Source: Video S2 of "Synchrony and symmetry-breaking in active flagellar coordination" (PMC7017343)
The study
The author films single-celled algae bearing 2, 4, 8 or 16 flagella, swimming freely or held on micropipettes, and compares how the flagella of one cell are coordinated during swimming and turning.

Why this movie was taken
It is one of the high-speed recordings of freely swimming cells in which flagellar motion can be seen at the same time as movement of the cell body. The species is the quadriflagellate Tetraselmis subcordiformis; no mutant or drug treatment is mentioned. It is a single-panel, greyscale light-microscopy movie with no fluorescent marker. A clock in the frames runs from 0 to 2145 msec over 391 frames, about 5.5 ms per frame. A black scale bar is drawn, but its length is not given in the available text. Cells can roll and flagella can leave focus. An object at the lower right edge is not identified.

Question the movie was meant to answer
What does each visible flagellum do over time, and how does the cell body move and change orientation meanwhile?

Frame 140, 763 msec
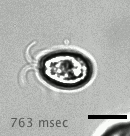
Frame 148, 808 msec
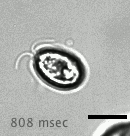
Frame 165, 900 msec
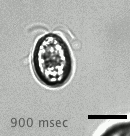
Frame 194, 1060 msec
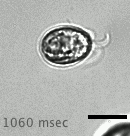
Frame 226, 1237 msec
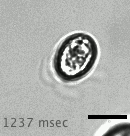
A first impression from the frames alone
Inner flagella answer only some outer beats, but start at a fixed phase of that beat. Frames: the inner flagella lie folded along their flank for many beats, then make isolated strokes of about one beat (about 763-780, 966-989, 1302-1324, 1396-1412, 1462 and 1500-1521 ms). In the clear cases the lift comes within about one frame of the outer shaft straightening, and some gaps are close to two or three beats. Known: in related green algae basal bodies are joined by contractile fibres, and beating flagella also couple through fluid. Inference: a resting flagellum near its beating threshold may be triggered at one phase of its sister's cycle, giving gated, beat-skipping firing rather than independent slow beating or random starts. This bears directly on how one cell controls its flagella separately. The sample is only about six to ten events, with four frames per beat.

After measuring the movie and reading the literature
Resting flagella move in time with active neighbour
In one alga described as swimming with one of its four flagella, a mostly resting flagellum on the opposite side sometimes lifts, and 13 of 16 lifts scored by eye were first seen as the active flagellum straightened.

The tests that would settle this, namely blind tip tracking at kilohertz rate in a held cell with flow measured at the tip, cannot be run on this movie. What follows concerns one cell.

The source paper presents this Tetraselmis as turning on one beating flagellum while three rest. I rotated every frame into a body-fixed view to ask whether a resting flagellum on the opposite flank truly rests.

It does not stay entirely still. The active flagellum beats at about 45 Hz, four frames per beat. On the other flank an arched flagellum at times lifts, straightens partly and folds back, most clearly from frames 139, 155, 168 and 176, then 238, 254, 266, 274 and 286. By eye, 8 of 23 beats in the sharp windows carry a large lift, 4 a medium one and 11 little. The automatic rise measure is a continuum and contradicts some of these classes. Beat skipping is therefore suggested, not established.

The timing holds on average. By eye, 13 of 16 lifts first appear when the active flagellum is extended, but scoring was not blind, and phase was interpolated for two early lifts. Optical flow, without picking events, is outward only on the step ending at that extension in four of four windows; pooled circular-shift p is 0.0008. Automatic event-picking was mostly non-significant. Phase is known only to a quarter cycle.

Whether the lift is active remains open. The largest body kick falls on the same step. Body recoil alone predicts tip motion of the wrong sign in all five marked lifts, which travel 15-18 source pixels against 3 in one quiet control. Active-flagellum and body measures do not differ between large-lift and quiet beats, which favours a changing inner flagellum; but the classes are by eye, few, and the lifts leave no measurable trace in body motion. Passive flow and out-of-plane tilt remain live. Triggering through basal fibres is untested.

The nearest result I opened is near-threshold resting flagella in an octoflagellate that switch to full beating when weakly forced; phase locking between continuously beating flagella is familiar. The source calls small motion of inactive flagella passive in another species and plots no flagellar phase for this cell (supplement text). What is left as new is small: partial strokes of a resting flagellum, timed on average to its active sister. None of four other movies could test it.

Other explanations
1. PASSIVE FLOW from the outer stroke moving a limp flagellum (about 30%). For: the source paper calls small fluctuations of inactive flagella passive; motion is locked on average, lifts are graded, and small lifts occur on other beats. Against: outer and body measures are similar on large-lift and quiet beats, with by-eye classes. Tip flow was not measured.
2. PROJECTION OR FOCUS: a flagellum beating more regularly is seen only when tilted into plane (about 15%). For: lifts recur at broadly similar headings in two turns (275/227/184/153 vs 292/244/202/178 deg); two flagella lie on that flank. Against: in 143-150 the folded shaft stays visible through two outer beats, although the flow measure flags 143 and 147.
3. BODY RECOIL alone (about 5%). For: the largest kick, 10 deg per step, falls on the same step. Against: predicted x motion has the wrong sign in 5 of 5 marked lifts; rise does not correlate with kick (rho -0.04, p 0.85).
4. INDEPENDENT SLOW BEATING (about 5%). Against: pooled phase lock; for: weak event-level tests.

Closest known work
Nearest, opened in passages: PMC7616082. In octoflagellate P. octopus, quiescent flagella show small oscillations that switch to full beating under noise or weak forcing, all flagella together in shocks. Same: near-threshold resting flagella. Left as new: partial strokes of one resting flagellum timed to an active sister, in one Tetraselmis cell.
PMC7017343 (source, opened): partial activation in this species; calls small motion passive in another; no phase analysis of this cell.
PMC3973360 (opened in passages): Chlamydomonas phase locking and slips; both flagella beat continuously.
PMC4113993 and PMC11098555 (search results only): hydrodynamic synchrony of flagella on separate cells; one flagellum setting the beat.

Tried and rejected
Frame differencing on the inner side: 2-frame alternation and clock text in the zone; discarded. Polar kymograph: flank and halo contaminate. Reach jumps: contrast-dependent, pooled p 0.04 and 0.20. Thresholded flow events: p 0.07-0.73, and disagree with the eye at 143 and 147. Not supported: larger outer beats or body kicks explaining large lifts; rigid-body tip lag. The similar 4-3-2 spacing in two turns is not claimed: two turns, by-eye events, and focus repeats with heading.

